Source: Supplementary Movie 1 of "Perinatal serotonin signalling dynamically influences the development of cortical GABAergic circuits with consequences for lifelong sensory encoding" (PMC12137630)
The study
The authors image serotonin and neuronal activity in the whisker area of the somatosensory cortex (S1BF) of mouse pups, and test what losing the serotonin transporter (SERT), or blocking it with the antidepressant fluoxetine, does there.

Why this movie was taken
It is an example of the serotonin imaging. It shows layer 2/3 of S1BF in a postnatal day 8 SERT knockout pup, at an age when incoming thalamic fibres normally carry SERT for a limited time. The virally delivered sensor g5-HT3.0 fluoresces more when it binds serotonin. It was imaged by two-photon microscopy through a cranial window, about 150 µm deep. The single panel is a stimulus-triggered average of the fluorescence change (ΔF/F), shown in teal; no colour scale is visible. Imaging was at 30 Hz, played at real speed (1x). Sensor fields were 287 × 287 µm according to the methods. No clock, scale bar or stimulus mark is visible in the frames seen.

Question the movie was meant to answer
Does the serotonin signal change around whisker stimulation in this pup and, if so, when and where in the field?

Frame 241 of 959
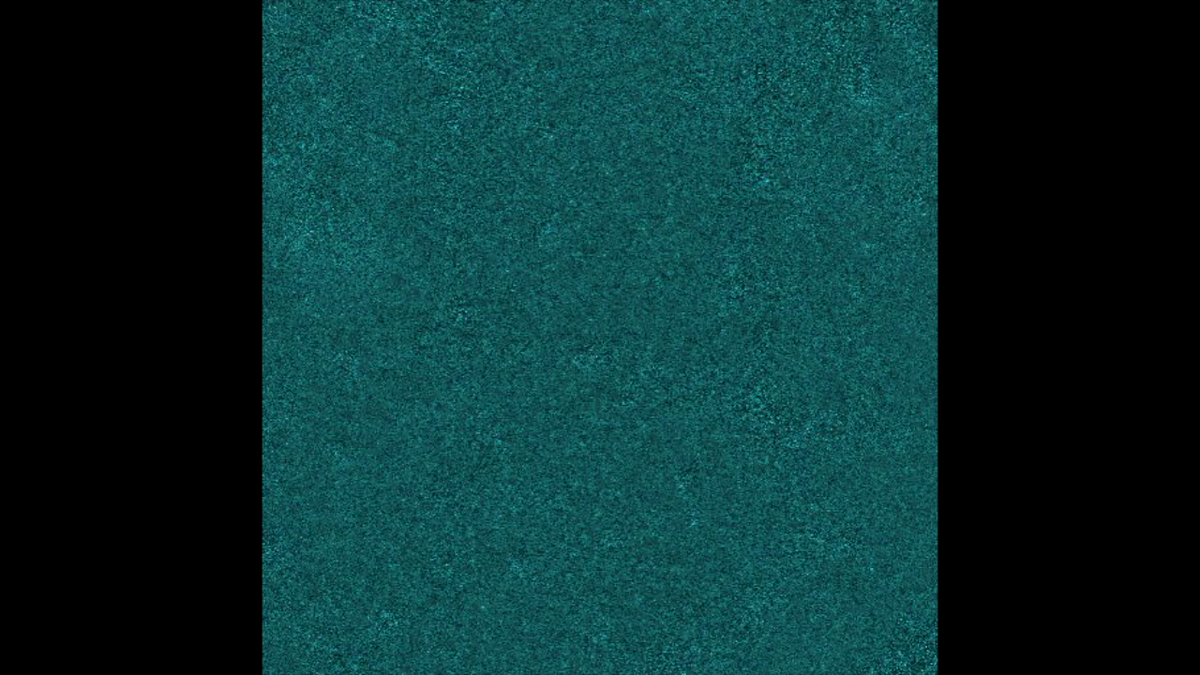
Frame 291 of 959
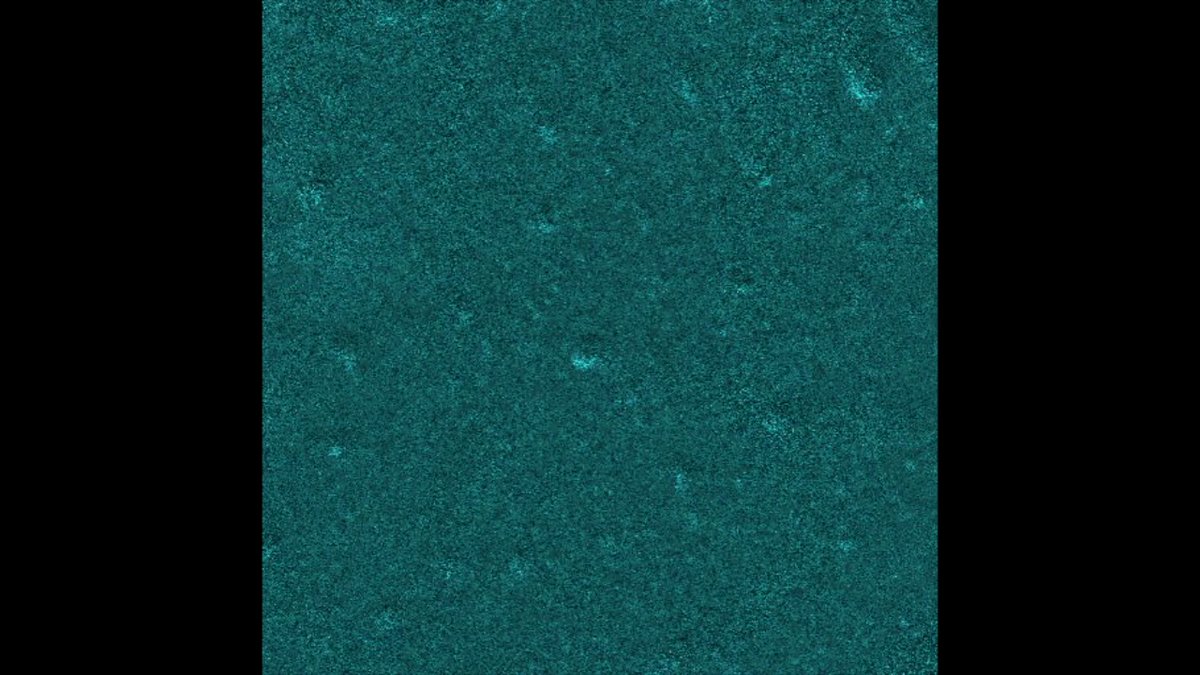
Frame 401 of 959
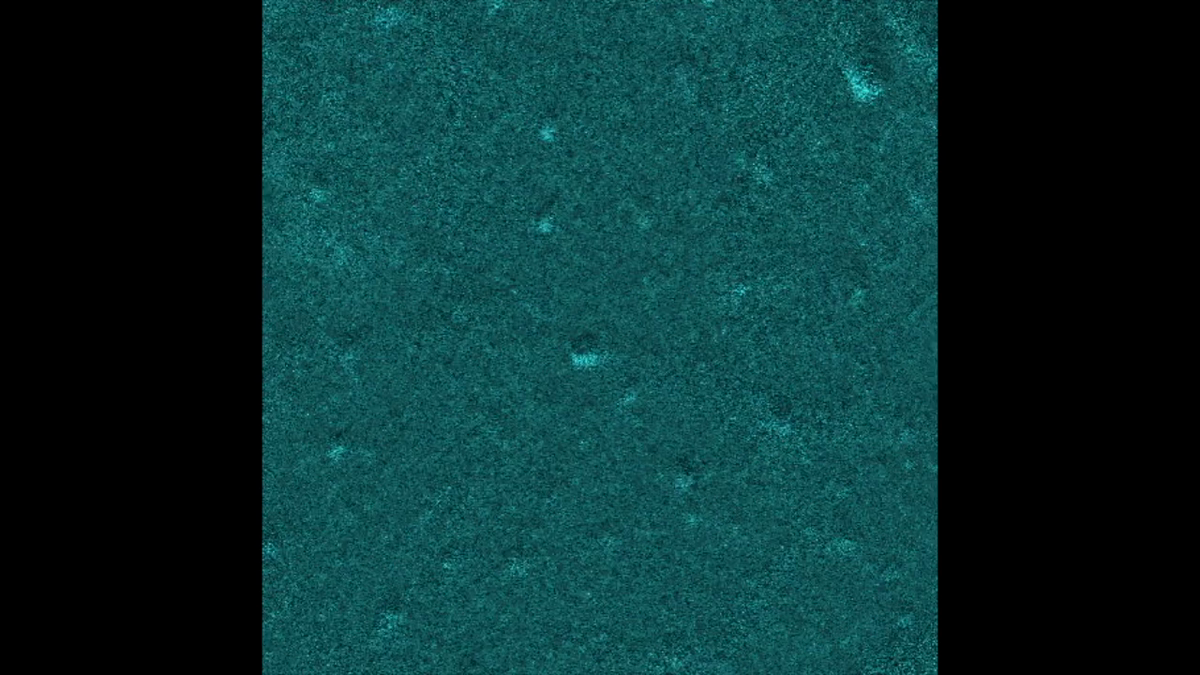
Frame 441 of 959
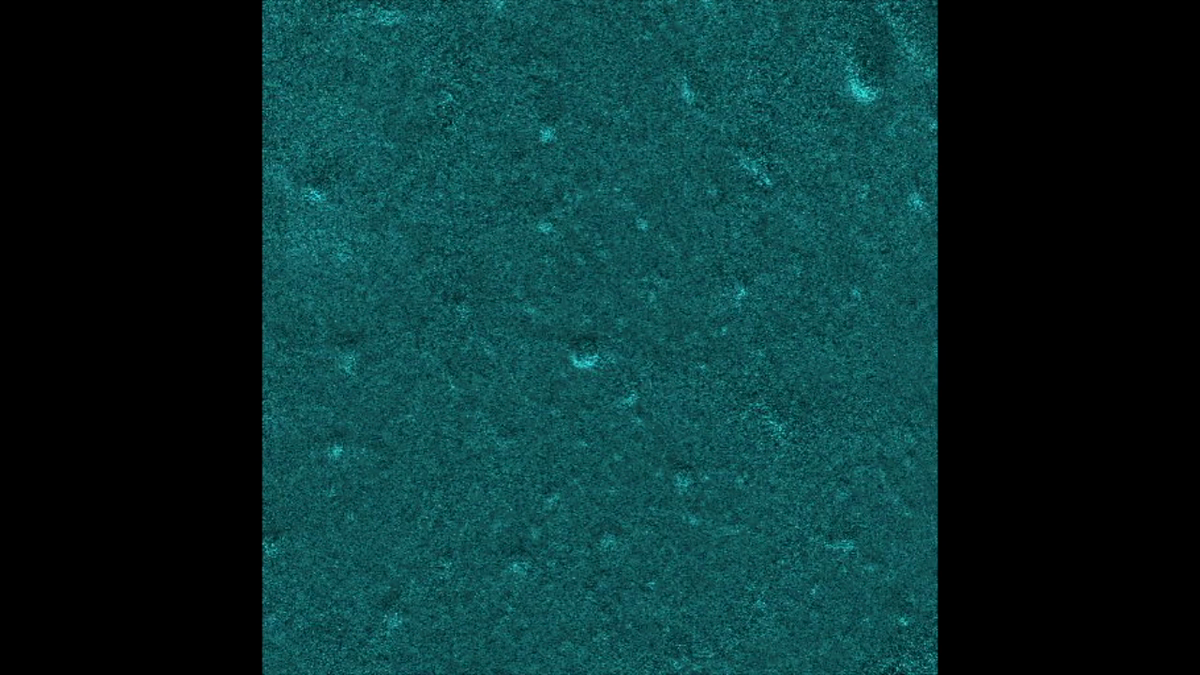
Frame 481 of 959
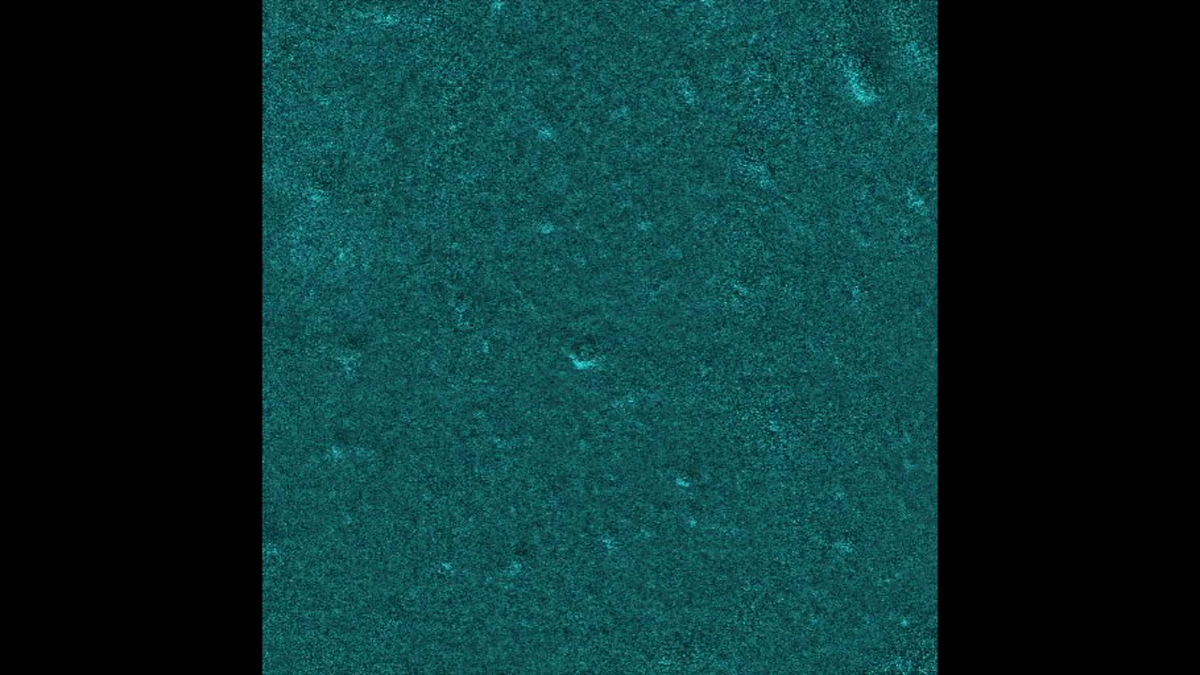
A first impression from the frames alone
Slow, coordinated signal at sensor-poor sites begins about 2 s after the stimulus, peaks near 9-10 s and is gone by about 19 s. Seen: the spots are almost absent 1-2 s after the onset label, stand out by frame 291, are strongest around frames 451-471, fall by about half and nearly vanish by frame 741. The neuropil between them stays nearly level. The bright sides and the dark margins, nearly all on the same side, rise and fall together. Inference: a slow tissue shift (posture, or cortical blood volume pushing the tissue) fits best. Its lasting presence after the stimulus would then be a physiological response of the pup rather than serotonin. It matters because averaging these sites as regions of interest could give a trace that looks like a delayed, long-lasting serotonin response in a SERT knockout. A serotonin component is not excluded.

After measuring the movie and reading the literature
Delayed 'serotonin' spots are mostly tissue shift
In this one averaged movie of one pup, the bright spots that look like a slow, delayed serotonin response are mostly dark, sensor-poor spots of tissue moving a few micrometres up the image, a movement that also appears just before the stimulus label.

What cannot be tested comes first. The movie is one average from one pup, with no single trials, static red channel, no-stimulus trials or SERT-carrying control. Why the tissue moves, and whether the stimulus moves it, stay open.

What is seen: the spots are real, and they are mostly displacement. ΔF/F hides the anatomy, but photon noise recovers it, because dim tissue is noisy. A noise map from quiet frames shows vessels and dark, roughly cell-sized holes. Of the 40 brightest spots, chosen from the response alone, 34 lie in the darkest tenth of that map and 39 in the darkest quarter.

At 40 holes chosen from noise alone, the signal is +1.4 grey levels at 1-2 s, 12 at 4-7 s, 18 at 9-10.5 s, about 7 at 13-18 s and 0.6 at 19-22 s; bright neuropil stays near baseline. The described time course holds, with one correction. The same pattern rises from 1.5 s before the label to 30% of its peak, well outside quiet-period noise, then vanishes and returns.

The bright side faces down in 37 of 40 holes. Moving the noise map up about 17 pixels, roughly 7 µm, explains 0.53 of the variance, from a reliable share of about 0.88; the opposite move explains almost none, and four of four quadrants choose nearly the same shift. Shift beats symmetric brightening, the pattern expected of local serotonin, in 32 of 37 holes.

Evidence against a pure shift: five holes fit symmetric brightening as well or better, and adding it improves the fit slightly (0.526 to 0.542) where a planted pure shift needs none. A mix of shifts, focus change or a small serotonin part could do this, and the movie cannot separate them.

Two calcium movies from the group cannot test the spots. Both show slow displacement, about 12 µm and 4-5 µm. Posture is therefore plausible as the cause, by inference only.

The paper presents this movie as serotonin signalling and states that registration and exclusion handled movement. Its Fig. 1f plots a similarly slow knockout mean. My result does not overturn it: shift accounts for about a third of this pup's field rise, and a small post-label rise remains (0.84 against 0.66 before).

The group had already shown non-serotonin changes of this sensor in adults (PMC10853926), and motion artefacts are well known. What is new is local: in this movie, small regions on dark sites would mainly report movement.

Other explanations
1. Serotonin near cell bodies as the main cause: 0.04. For: right sensor, slow time course like Fig. 1f, symmetric model R2 0.27, better in 5 of 37 holes, small positive extra term. Against: shift better in 32 of 37; dark margins in 35 of 37; planted symmetric brightening has a flat directional profile. As a minor component: not excluded.
2. Pure focus (z) change as the main cause: 0.05; as an added component about 0.35. For: extra symmetric term; slanted vessels could give aligned dipoles. Against: same direction in 4 of 4 quadrants; isotropic blur alone R2 at most 0.33 and adds at most 0.02 to shift.
3. Blood-volume occlusion as the direct cause: 0.01. For: known in GFP controls. Against: it does not predict same-side bright/dark pairs. Blood volume pushing tissue remains possible as the cause of movement (about 0.2, against 0.7 for body movement; both inferred).
4. Encoding or display artefact: under 0.01. Against: split-half r 0.65-0.79 between independent images, no saturation at the 99.9th percentile.

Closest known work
Nearest: PMC10853926 (opened), same group, adult S1BF. Whisker-evoked changes of this sensor, including mixed up/down subregions, also occur with plain GFP and were attributed to intrinsic or hemodynamic signals. Same: non-serotonin change in this sensor after whisker stimulation. Differs: adult, dip at about 1 s, no displacement dipoles. Left as new: only the local fact that this pup example contains a slow lateral shift at dark sites; no new phenomenon.

PMC12119086 (opened): adult GFP and GRAB signals share hemodynamic effects; brain movement discussed as another possible source but not favoured.
PMC7318612 (opened): axial motion mimics brightness changes in behaving mice; ours is mainly lateral.
PMC6305597, PMC9088923, PMC12214772 (not opened; abstracts): lateral motion artefacts are well known.

No paper found on this in pups with a serotonin sensor.

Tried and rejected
Small-shift gradient model: R2 0.05, against 0.25 for a hole-brightness term; taken alone this favoured brightening. Finite shifts as large as the hole fit better (0.53). Isotropic blur: R2 at most 0.33, adds at most 0.02. Symmetric brightening: 0.27 alone, adds 0.016. Motion as the whole cause of the field rise: rejected, shift predicts 0.50 of 1.34 at the peak. The remainder is 0.66 at -1 to 0 s, 0.56 at 1-2 s and 0.84 at 2-10.5 s (within-window sd 0.09-0.12), so a small post-label rise is left, which shift does not explain. An unexplained field step occurs near -4.2 s.

